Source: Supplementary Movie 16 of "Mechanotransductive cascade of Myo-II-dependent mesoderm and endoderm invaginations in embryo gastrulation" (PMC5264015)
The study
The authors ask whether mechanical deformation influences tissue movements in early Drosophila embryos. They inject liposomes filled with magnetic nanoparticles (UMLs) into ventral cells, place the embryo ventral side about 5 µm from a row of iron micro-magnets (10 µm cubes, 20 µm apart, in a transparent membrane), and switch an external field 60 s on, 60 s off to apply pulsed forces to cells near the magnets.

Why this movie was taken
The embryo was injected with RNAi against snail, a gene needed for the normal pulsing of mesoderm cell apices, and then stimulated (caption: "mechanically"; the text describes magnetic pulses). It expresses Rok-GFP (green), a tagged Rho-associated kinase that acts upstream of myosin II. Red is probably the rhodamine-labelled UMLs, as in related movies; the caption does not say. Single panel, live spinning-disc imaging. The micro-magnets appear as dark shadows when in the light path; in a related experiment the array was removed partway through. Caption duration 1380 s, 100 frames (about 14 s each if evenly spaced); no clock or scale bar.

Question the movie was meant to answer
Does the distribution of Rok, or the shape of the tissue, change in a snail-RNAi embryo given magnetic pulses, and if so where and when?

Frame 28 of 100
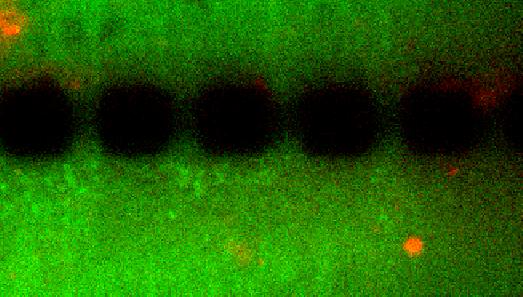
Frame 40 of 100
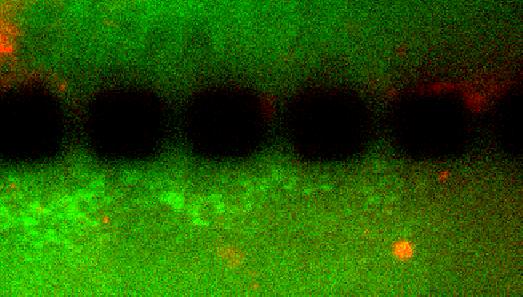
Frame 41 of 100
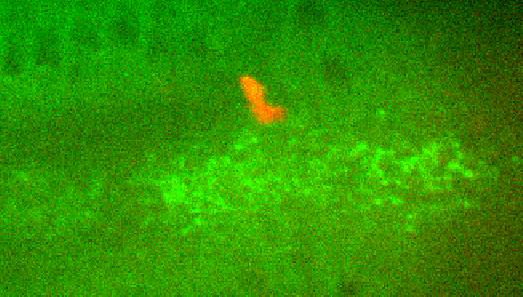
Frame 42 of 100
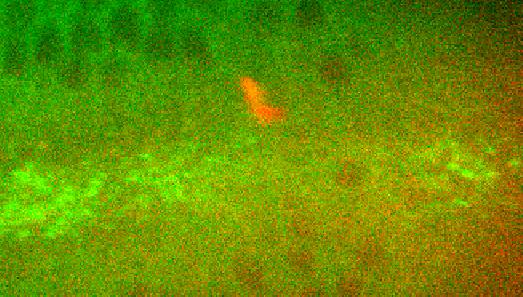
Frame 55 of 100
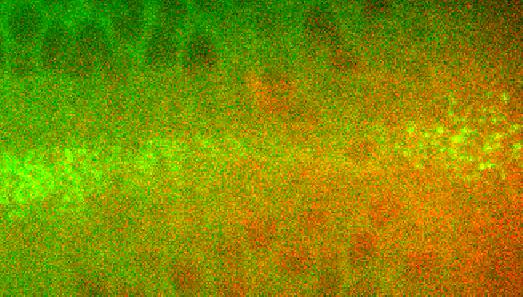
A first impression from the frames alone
Rok clusters form along a line offset from, and slightly oblique to, the magnet row. Seen: before the array disappears, clusters at one end lie farther from the magnets than those toward the middle. After removal the full band keeps the same slight slant and sits mostly beside the row, without obvious one-to-one spacing with the magnets. Inference: the position of Rok recruitment seems set by a tissue axis, such as the ventral midline or the peak of Twist/Fog activity, and force acts more as a permissive trigger than as a spatial template. Cells hidden by the magnets could not be scored before frame 41, but the uncovered lane afterwards is mostly diffuse.

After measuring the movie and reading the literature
Rok band runs under, not beside, the magnets
In this one embryo the band of Rok clusters that seems to form beside the magnet row also appears to extend beneath it, as a brief sideways slide of the tissue reveals, and its slant of a few degrees has not been separated from simple misalignment of the row.

What cannot be settled comes first: this movie has no depth stack, midline marker or angled row, so what places the Rok band is untested.

In snail-RNAi embryos the mesoderm normally fails to gather Rok at its apices. The one control movie without magnets shows no clusters, and the one snail-fog RNAi movie with magnets essentially none. In this stimulated embryo Rok clusters do appear, from about frame 28. Do they form on a line beside the magnets, as if the tissue rather than the force chose the place?

The clusters visible before removal do lie below the row. But in both unique frames 37 and 38 they are seen above it (22 of 29 and 18 of 27 detections). I first took this for refocusing. Masked cross-correlation instead indicates that the tissue slid about 64-70 px against the row and returned by frame 40; the outward and return shifts add up to the direct frame 36-to-40 shift. The correlations are low, 0.17-0.22, and for 36-to-38 the peak ranks second to zero shift, so a change of focus or tilt is not excluded. Moved back, those clusters fall in the shadow of the magnets. The band then runs under the row as well as beside it.

After removal the nominal lane is indeed poor in clusters at frame 42 (5 of 24), then holds most of them (28 of 32 at frame 56, 31 of 33 at 70). Tissue convergence contributes, and the lane's place in the tissue is uncertain after such shifts. Frames 41 and 42, with nuclei in register, show clusters in different parts of the band, so empty stretches can reflect focus.

The slant is a few degrees after removal, but before removal it cannot be told from the row (-1.1, interval -2.5 to 0.0 degrees). Two of two other rescued movies, with other labels, also show bands off the row. The row was laid along the ventral midline by design, so slight misalignment is the plain reading.

The idea that force is merely permissive cannot be judged. The published force map has lobes on both sides of the row, nearly continuous along it at 15 um, so a band without magnet spacing is also what a force template would give. The paper reports Fog-dependence and spread along the mesoderm, and Supplementary Fig. 8b shows the slanted band without comment.

Conclusion: in this embryo the offset is largely masking, movement and focus; the slant is minor and ambiguous.

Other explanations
(1) Refocus or tilt alone moved the clusters across the row in 37-38: about 20%; against it, the closed displacements; for it, the low correlations. I first favoured this. (2) Magnetic force as spatial template: about 30% as contributor; for it, the paper's force map has two lobes flanking the row, nearly continuous along it at z=15 um, so an unspaced flanking band is what it would give; against a strict template, bands differ from the row angle in 3 of 3 rescued movies. (3) Tissue axis sets position and force is only permissive: about 50%, fits the slant, but the row was laid along that axis by design; untested here. (4) UML loading sets position: about 10%; broad red is strongest at right and bottom and does not trace the band, though late Rok is also strongest at right. (5) Rotation or displacement of the embryo at removal explains part of the later angle: about 25%; the slant is clear only after removal. Not mutually exclusive.

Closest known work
PMC5264015 (opened): nearest; same experiment and rescue, slanted band displayed in Supp. Fig. 8b, spread along the mesoderm from a local indent reported. It does not measure band against row; that measurement is all that is left as new, and it is ambiguous. PMC7054018 (opened, passages): Twist-dependent myosin gradient, and argument that mechanical feedback is not the primary inducer of mesoderm myosin; no magnets. PMC9672098 (opened, passages): mechanical feedback patterned along DV for junctional myosin in the germband; not Rok, no magnets. PMC8896829 and PMC8284804: search results only, not opened.

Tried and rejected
Threshold segmentation merged the magnets into one object; column profiles were used. A narrow patch search missed the shift because it skipped the range near 70 px; an unbounded masked search gave no output; the FFT masked version worked. The spot detector fails on the WT movie (edge detections, saturated green), so WT was judged by eye and its zeros in saturated control areas are weaker evidence than in the main movie. Red spots cannot serve as embryo landmarks: the bright bead stays with the row and is gone once the row is removed.

